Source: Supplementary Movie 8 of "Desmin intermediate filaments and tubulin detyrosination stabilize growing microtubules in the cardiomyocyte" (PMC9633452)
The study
The authors ask how the intermediate filament protein desmin and the tyrosination state of tubulin affect the growth and shrinkage of microtubules in isolated adult rat ventricular cardiomyocytes, using adenoviruses to change each one.

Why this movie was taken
It belongs to the tyrosination experiments, which compare null virus, TTL (tubulin tyrosine ligase) and TTL-E331Q. This cell, labelled E331Q, expresses TTL-E331Q, a catalytically dead TTL that binds and sequesters tubulin but does not tyrosinate it; it separates the two activities of TTL. The cell also expresses EB3-GFP, which marks the plus-ends of growing microtubules and, more faintly and non-specifically, the Z-disk regions of the sarcomeres. Single panel, apparently one fluorescence channel shown in a blue-to-white colour scale. Airyscan confocal imaging about 48 h after infection, 1 frame per second; the printed clock runs from 00:00 to 03:46 (min:s). Scale bar 2 µm.

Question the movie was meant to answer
How do microtubule plus-ends behave over time, and where relative to the Z-disks, in a cell expressing TTL-E331Q?

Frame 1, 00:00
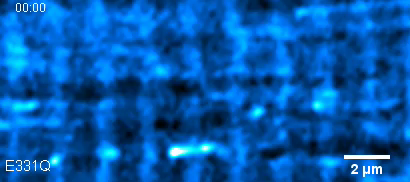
This adult ventricular myocyte is packed with myofibrils, and its microtubules mostly thread lengthwise between them, crossing one sarcomere after another. Each microtubule grows by adding GTP-tubulin at its plus-end, where EB3 recognises the fresh cap; when growth stops the cap is lost, EB3 leaves, and the end may pause or shrink. From other work, desmin at the Z-disk is thought to stabilise microtubules there, and detyrosinated tubulin favours that interaction. TTL restores the terminal tyrosine but also binds free tubulin dimers. TTL-E331Q keeps only the binding, so this cell tests whether sequestration alone changes plus-end behaviour.

The cell appears to be at rest, with faint transverse EB3-GFP bands about 2 µm apart marking Z-disks at a normal sarcomere length. At least a few plus-ends are probably growing, since compact bright EB3-GFP spots stand out, some on Z-disks and others between them. The strongest signal is a streak nearly one sarcomere long that lies along the cell axis and crosses a Z-disk, with an intense focus at one end and a weaker one near the other. It could be a comet with a long tail, or two plus-ends sharing a track. A single frame cannot give growth direction, or separate a growing end from a static EB3 deposit.

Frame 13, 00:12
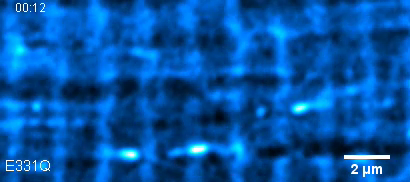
Microtubules in this cell are still growing, in both directions along the cell axis, so TTL-E331Q has not abolished assembly. One EB3-GFP comet leaves a Z-disk and advances about 0.9 µm into the sarcomere. Near another Z-disk, a bright comet and a faint one separate in opposite directions, each covering roughly 0.8–1 µm. That is about 4–5 µm/min. The bright one intensifies before drawing out into a comet with a tail, probably because its EB3-binding cap was building as growth resumed. Their divergence fits antiparallel microtubules sharing a Z-disk region.

The long streak now looks more like two EB3 foci on one track than one comet. The outer focus dims almost in place, while the other creeps about 0.4 µm toward the Z-disk and slows.

Elsewhere, a plus-end between Z-disks barely advances while its EB3 dwindles, suggesting that growth is stopping there. Pause, shrinkage and drift out of focus cannot be separated, because the microtubule lattice is unlabelled.

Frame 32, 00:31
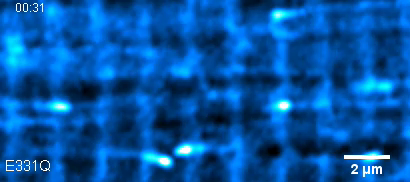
Plus-ends in this cell now meet Z-disks with mixed outcomes. The comet that left a Z-disk earlier grows steadily across the next one, about 1.5 µm in 19 s (4–5 µm/min), and brightens beyond it, so its GTP cap survives the crossing. The formerly faint, diverging plus-end reaches a Z-disk by 00:22, and its EB3 then stretches into two foci, one beyond the Z-disk. This could be one end moving on or two ends.

The early streak's outer focus behaves differently. It has faded to a faint track, and between about 00:15 and 00:20 the tip draws back at least 0.6 µm to the Z-disk where the second focus sits, probably after catastrophe. That second focus creeps through the Z-disk at just under 2 µm/min.

The bright comet of the diverging pair loses EB3 near a Z-disk around 00:18–00:22, so growth probably stops. An oncoming plus-end, growing the opposite way, slows and brightens at the same Z-disk.

Two plus-ends that were dim between Z-disks at 00:12 have brightened and grown about 1 µm. Dim EB3 therefore does not prove lasting arrest, which weakens the earlier reading.

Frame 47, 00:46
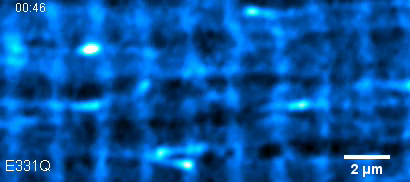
Plus-ends in this cell now resume, pass one another and stall, so the Z-disk is not the only place where growth stops. A plus-end that sat at a Z-disk at 00:31 advances about 0.8 µm by 00:41, then stops near mid-sarcomere and loses much of its EB3, probably because GTP-tubulin addition has slowed and its cap has shrunk. By contrast, a neighbouring pair grows past each other on adjacent tracks, direct evidence of antiparallel microtubules. One of the pair creeps off its Z-disk until about 00:36, then speeds up to roughly 5–6 µm/min, so slowing there was temporary.

The comet that crossed a Z-disk earlier keeps its 4–5 µm/min, but its EB3 thins and stretches as it nears the next one. Another plus-end appears between Z-disks at 00:41, brightens sharply and grows about 0.4 µm to a Z-disk's edge. Rescue, new growth or entry into focus could each explain its appearance.

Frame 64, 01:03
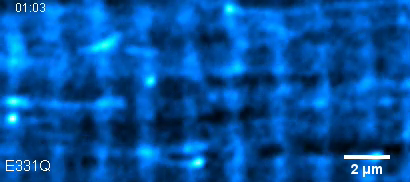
Z-disks in this cell act more like slow zones than barriers: several plus-ends linger there, and some then resume. The brightest EB3 comet edges through a Z-disk at about 2–3 µm/min until 00:57, then speeds up to roughly 5 µm/min. Its compact cap stretches and dims as it goes, as expected if fast growth lays down a longer stretch of lattice before EB3 sites are lost. It also veers off the cell axis, probably along a bent track. On a neighbouring track, a comet condenses at the same Z-disk, then extends past it and fades.

Of the pair that passed each other, one slows and dims at its next Z-disk, while its partner waits at the opposite Z-disk until about 00:54, then grows about 0.4 µm. Another focus stays almost parked on a Z-disk throughout.

Elsewhere, a plus-end between Z-disks loses its EB3 by 00:54, so growth probably ends there. A new comet appears at 00:54 and reaches a Z-disk at about 4 µm/min. Sequestration thus spares Z-disk pausing and crossing, but their frequency needs controls.

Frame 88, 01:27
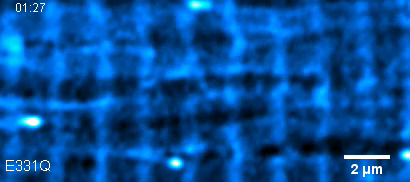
Catastrophe and rescue can probably now be followed on one microtubule. Its plus-end creeps at about 2 µm/min just past a Z-disk until 01:11, then loses its bright EB3 cap by about 01:16. The faint track behind it shortens by roughly 1.6 µm in 7–8 s, two to three times faster than ends grow here. A compact EB3 focus lights up at the retreated tip by 01:24, between Z-disks, and regrows. That fits shrinkage followed by rescue, though a second end on the track could mimic it. Weak EB3 along the lattice thus lets shrinkage show.

An oppositely directed comet crosses most of a sarcomere at 4–5 µm/min, but loses its EB3 short of the next Z-disk by 01:23. Its faint track has drawn back about 0.7 µm by 01:27, so this too is probably catastrophe rather than a pause.

At a Z-disk, by contrast, a plus-end parked there since about 01:03 nearly loses its EB3 by 01:11 without visibly retreating, regains it, then grows off at about 5 µm/min. This looks like pause and recovery, possibly with the end anchored there. Another end waits on its Z-disk until 01:07, then grows obliquely at about 4 µm/min, dimming before the next.

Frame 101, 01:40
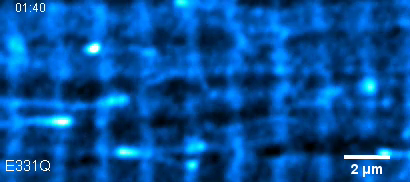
Two shrinking microtubules in this cell are probably rescued at or close to Z-disks, so the Z-disk may favour restart. The oppositely directed track keeps drawing back until about 01:29, to within 0.4 µm of the Z-disk its end had left. EB3 gathers on that tip by 01:33, and the end grows away again at about 4 µm/min.

The other track, which had stretched nearly 1 µm past its Z-disk, withdraws almost to that Z-disk by 01:30. EB3 builds up on its tip from about 01:31 to 01:36 with almost no advance, then stretches about 0.5 µm beyond. The end thus retreated before its cap was rebuilt, and stopped shrinking at the Z-disk, perhaps because the lattice is held there. A second end on either track remains possible.

Below it, a comet grows about 1.2 µm at roughly 6 µm/min and crosses a Z-disk with little slowing. The end rescued by 01:24 covers 0.6 µm at 5 µm/min, then stalls on a Z-disk and dims, so the Z-disk alone does not decide the outcome.

Elsewhere, a faint track fades around 01:34 before a bright focus appears along it, between Z-disks, and creeps forward. This may be shrinkage then rescue, though new growth or refocusing could also explain it.

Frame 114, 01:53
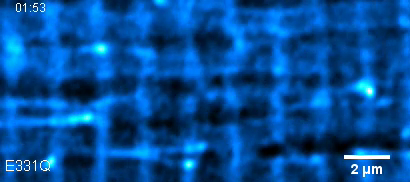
Restarting at a Z-disk does not guarantee sustained growth. The microtubule whose cap was rebuilt extends to the next Z-disk by about 01:46, but its EB3 has thinned to a faint, slanting track by 01:44. That track stays visible until about 01:51 without clear retreat, so its end probably paused rather than shrinking at once. The neighbouring plus-end leaves its Z-disk steadily at about 5 µm/min; its bright cap draws out and dims just short of the next one by 01:53.

An oppositely directed end creeps toward a Z-disk, then loses its compact cap by 01:49, leaving a faint track. Another creeps about 0.3 µm onto a Z-disk at under 2 µm/min with its EB3 still bright, so slow advance need not mean cap loss.

A focus parked on a Z-disk brightens, then dims around 01:49 as a faint plus-end arrives obliquely. The bright focus there by 01:53 could be either end. Elsewhere, growth in the opposite direction continues at 4–5 µm/min, so stalling is local rather than cell-wide.

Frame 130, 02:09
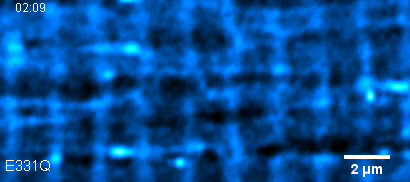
Shrinkage and rescue now repeat on tracks that have already shown them. The oppositely directed microtubule that had lost its cap by 01:49 shortens by nearly 1 µm between about 01:53 and 01:57. EB3 gathers into a compact cap about 0.4 µm short of the Z-disk behind by 02:00, close to the earlier rescue site, and the end regrows at about 4 µm/min. Stabilisation at the Z-disk may favour this rescue, but a second end remains possible.

Other rescues occur farther from a Z-disk. The end rescued at 01:24 dims after 02:00, its faint track shortens, and a cap relights by 02:07, roughly 0.7–0.9 µm back. On another oppositely directed track, the cap is lost by 02:01, the tip recedes about 1.3 µm in 6 s, and a cap forms near mid-sarcomere by 02:08.

Another microtubule reaches a Z-disk at 01:56, yet loses its cap by 02:01. Its faint track draws back toward the previous Z-disk by 02:09, so arriving there does not guarantee stability. By contrast, an end lingering on its Z-disk until about 01:58 then grows roughly 1 µm at 5–6 µm/min, and where an oblique end met the parked one, a comet leaves at roughly 6–8 µm/min.

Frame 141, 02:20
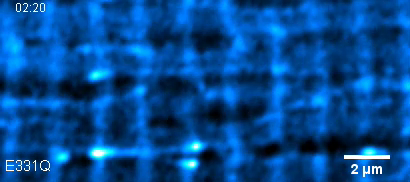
The oppositely directed end, probably the same one rescued before 02:09, grows steadily for another 0.9 µm at about 5 µm/min. It reaches the next Z-disk with its EB3 cap at its brightest, so rescue restored sustained assembly.

Other ends approach Z-disks slowly with strong caps. Two advance only about 0.4 µm (2–2.5 µm/min) while brightening until about 02:16, one onto a Z-disk and the other through it, stretching and dimming beyond. Slow tubulin addition there can therefore coexist with a robust cap. A third brightens while growing toward a Z-disk at about 3.5 µm/min.

Elsewhere, the fast end that had trailed EB3 slows and loses its cap near a Z-disk by 02:16, but its faint track remains to 02:20, favouring pause over shrinkage. Another end dims on its Z-disk until about 02:14, then rebuilds EB3 and creeps off. The separate focus seen at 02:09 stays put and fades by 02:18, so it was a brief EB3 accumulation, perhaps a stalled end.

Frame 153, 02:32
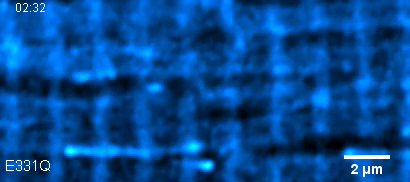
The oppositely directed, probably rescued microtubule crosses its Z-disk without pausing and grows about 1.2 µm at roughly 6 µm/min. Its cap is bright until about 02:30, then dims some 0.5 µm short of the next Z-disk. EB3 lines more than 3 µm behind it, past two Z-disks, much more than the end added here, so weak lattice binding or overlapping microtubules probably contribute. At the Z-disk ahead, another end loses its EB3 by about 02:26, probably stopping, though retreat or focus loss remain possible.

Of two neighbouring ends at another Z-disk, one holds position and dims while the other, after a brief wait, grows off at about 4 µm/min. Two microtubules at the same Z-disk thus differ, suggesting that cap state or attachment of each end matters.

Elsewhere, a plus-end condenses EB3 as it leaves its Z-disk at 3–4 µm/min. An oppositely directed one dims around 02:24, re-brightens by 02:28 and advances, resembling a brief pause, before dimming again.

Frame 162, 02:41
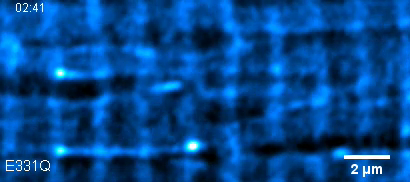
The two neighbouring ends at one Z-disk have swapped fates. The end that grew off adds only about 0.15 µm, then loses its EB3 cap by about 02:38–02:40 near mid-sarcomere. Its faint track has already drawn back about 0.4 µm by 02:41, so growth has probably given way to shrinkage. The end that held position condenses from a short streak into this cell's brightest focus by 02:40 without advancing. Slow growth can compact a comet but need not raise its peak this much, so a rebuilding cap, a second end arriving, or growth out of the focal plane are all possible.

The oppositely directed, probably rescued end slows to about 3 µm/min as its dimmed cap settles at the next Z-disk. On a parallel track, another end growing the same way brightens by 02:36 and reaches that Z-disk at 4–5 µm/min with its cap intact.

Elsewhere, the plus-end that left its Z-disk speeds up from about 3 to 6 µm/min while its comet lengthens to over 1 µm, again linking faster growth to a longer EB3-binding region.

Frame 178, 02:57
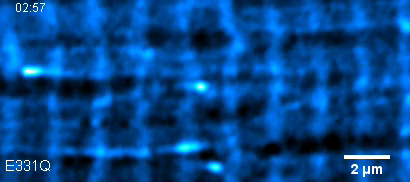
The cell's brightest EB3 focus now behaves like a growing plus-end. From 02:44 it draws out across its Z-disk to over 1 µm, and its front advances opposite to the central comet at roughly 3 µm/min until about 02:52. Its front then dims by 02:57, so growth is probably slowing. The rear stays lit, so two overlapping ends remain possible.

Just past the same Z-disk, the neighbouring end stops shrinking after only about 0.5 µm. A compact cap lights up at its retreated tip by 02:44 and grows the other way at 3–4 µm/min, so this looks like a short catastrophe and rescue.

The Z-disk again gives mixed outcomes. The parallel-track end crosses one at about 5 µm/min, whereas the probably rescued end loses its cap there by about 02:50. Its faint track persists but is thinning by 02:57, so a pause may be giving way to shrinkage. Elsewhere, another oppositely directed end loses its cap by 02:54, and its track recedes about 1 µm by 02:57. The central comet drops from about 6–7 to 2–3 µm/min just beyond a Z-disk while its EB3 compacts and brightens, again linking slower growth to a shorter cap.

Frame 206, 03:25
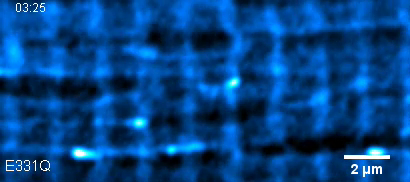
Plus-ends in this cell again restart at Z-disks. At one Z-disk a compact EB3 cap forms from about 03:00 and holds nearly still until 03:06. It then grows at about 6 µm/min, slowing to 3–4 µm/min as it reaches the next Z-disk. At the same Z-disk, the faint track on another myofibril draws back to it by 03:06. A cap lights up there by 03:08 and regrows past it at 4–5 µm/min, suggesting shrinkage and rescue, though a second end could mimic this. On a further track, the tip that began receding by 02:57 covers nearly 3 µm in all within about 10 s, before a cap appears on a Z-disk by 03:08.

Rescue is not guaranteed at the first Z-disk, however. A plus-end loses EB3 just short of a Z-disk by 03:13, and its track then draws back about 1.7 µm in some 6 s, reaching the Z-disk behind and vanishing without a new cap by 03:21.

The central comet surges to about 6–7 µm/min, then loses its cap short of its Z-disk by 03:16. Its track barely retreats, EB3 rebuilds by 03:20, and the end creeps onto the Z-disk, consistent with a pause. The lower comet advances again at 3–4 µm/min until 03:11; its cap then fades, with a weaker focus by 03:25.

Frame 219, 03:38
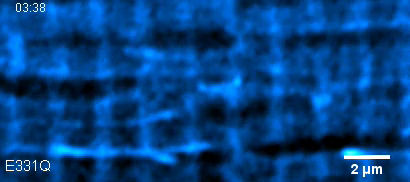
Growth and arrest continue side by side in this cell, and again the Z-disk does not dictate which follows. At one Z-disk, a plus-end probably restarts: an EB3 cap appears just past it at 03:27 and peaks around 03:29–03:32, creeping at about 2–3 µm/min. The end then speeds up to at least 4–5 µm/min and diverges obliquely from the main track while its comet lengthens and dims. It lies one sarcomere behind the Z-disk where the rapidly shrinking track was lost from view, so it could be that microtubule's rescue. A paused end, new growth or a microtubule entering focus could also precede it.

Above it, a comet crosses the same Z-disk without stopping, growing about 1 µm at 5–6 µm/min. It veers the other way and loses its bright cap by 03:38 near mid-sarcomere, leaving a track without visible retreat.

Two oppositely directed ends grow at about 5 µm/min: one crosses its Z-disk, the other stalls and dims on reaching its own around 03:34. The central end loses its rebuilt cap by about 03:32 but keeps its track at the Z-disk, so that recovery was brief and the end probably paused again.

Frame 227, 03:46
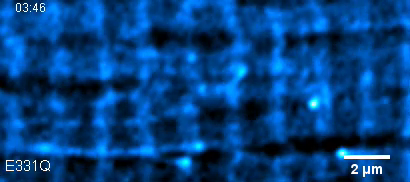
The microtubules stay dynamic to the end of the recording, and one plus-end now grows across the cell axis. From a central Z-disk, its EB3 cap turns and advances about 0.5 µm along the disk at roughly 4 µm/min, probably following a bent track between myofibrils.

The oblique end that had drawn out into a long comet grows about 0.8 µm at roughly 6 µm/min. It compacts and brightens as it reaches the next Z-disk and slows in the last second or two. Above it, another oblique end reaches that same disk with much weaker EB3, so cap brightness is a poor guide to whether an end is advancing. Between them, a streak dims and draws back slightly before a compact focus forms just past the disk, suggesting arrest and recovery.

Oppositely directed ends also differ. One crosses its Z-disk at about 5 µm/min and dims, while another forms an intense cap beside its disk and then barely creeps. Thus TTL-E331Q permits growth, pausing and crossing, but only controls can reveal altered frequencies.

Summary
Microtubules in this resting myocyte run mostly lengthwise between myofibrils, and EB3-GFP marks each plus-end while it carries a growing cap. The ends remained dynamic throughout and grew in both axial directions, usually at 4–6 µm/min. By 00:31 one comet had crossed a Z-disk without slowing, while others slowed or lost EB3 near one. From 00:46 ends also stalled mid-sarcomere, and antiparallel ends passed each other. Around 01:03 several ends lingered at Z-disks before speeding up. Several ends that lost EB3 then shrank: their faint tracks drew back, typically at 10–17 µm/min, and caps reappeared at or near the retreated tips at about 01:24, 01:33, 02:00, 02:07–02:08, 02:44 and 03:08. This is probably catastrophe and rescue, although a second end could mimic it. A few other ends lost EB3 while their tracks stayed in place, which favours a pause. By 03:46 growth, arrest and restart still coexisted, and one end had turned along a Z-disk. Each end thus switched state locally, with no visible cell-wide decline or rise in the number of bright caps.

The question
The movie answers this partly. In this TTL-E331Q cell, plus-ends grow, pause, probably shrink and recover. Z-disks are frequent sites of slowing, stalling and restarting, but they are not obligatory stops. Crossing is clearest at 00:12–00:31 and 02:20–02:32; lingering followed by growth at 00:46–01:03 and 03:00–03:11; and mid-sarcomere arrest at 00:41–00:46 and 03:38. The best shrinkage and rescue sequences run from 01:15 to 01:24, with the new cap between Z-disks, and from 01:49 to 02:00, with the new cap about 0.4 µm from one. Rescue therefore occurs both near Z-disks and away from them, and one track shrank back to a Z-disk and vanished without a new cap there (03:13–03:21). Tubulin sequestration without tyrosination does not abolish these behaviours. Without matched null-virus and TTL cells, and counts across many cells, the movie cannot show whether it changes their rates, frequencies or preference for Z-disks.

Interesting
1. Slow ends often have compact, bright caps, while fast ones draw out and dim (00:57–01:03, 02:32–02:57). In vitro, microtubules growing faster carry larger EB caps (PMC4829430), so growth speed probably sets how much lattice EB3 covers before its sites mature. I am moderately confident, since blur within a frame and focus also matter. Faster imaging with labelled tubulin, fitting comet profiles against speed, would test it.

2. The same tracks appear to cycle repeatedly. One end grows toward a Z-disk, shrinks back and restarts within about 0.4 µm of the Z-disk behind it twice (01:23–01:33 and 01:49–02:00); a neighbouring track loses and regains its cap three times (01:15–01:24, 02:00–02:07, 02:38–02:44). Repeated rescue of one microtubule would explain why EB3 returns to the same places. I am fairly sure of the recurrence but not that each track is a single microtubule, because bundled microtubules could reuse it. Kymographs with markers for the lattice, desmin and CLASP, followed by desmin or CLASP depletion, could separate these.

3. Neighbouring ends at one Z-disk can differ at the same moment (02:20–02:41), and some ends leave the cell axis (01:03, 03:46). Each microtubule's attachments or modifications may matter more than the Z-disk itself. I am confident of the difference, but the cause is a guess. Volumetric imaging followed by staining of the same microtubules for detyrosination would test it.

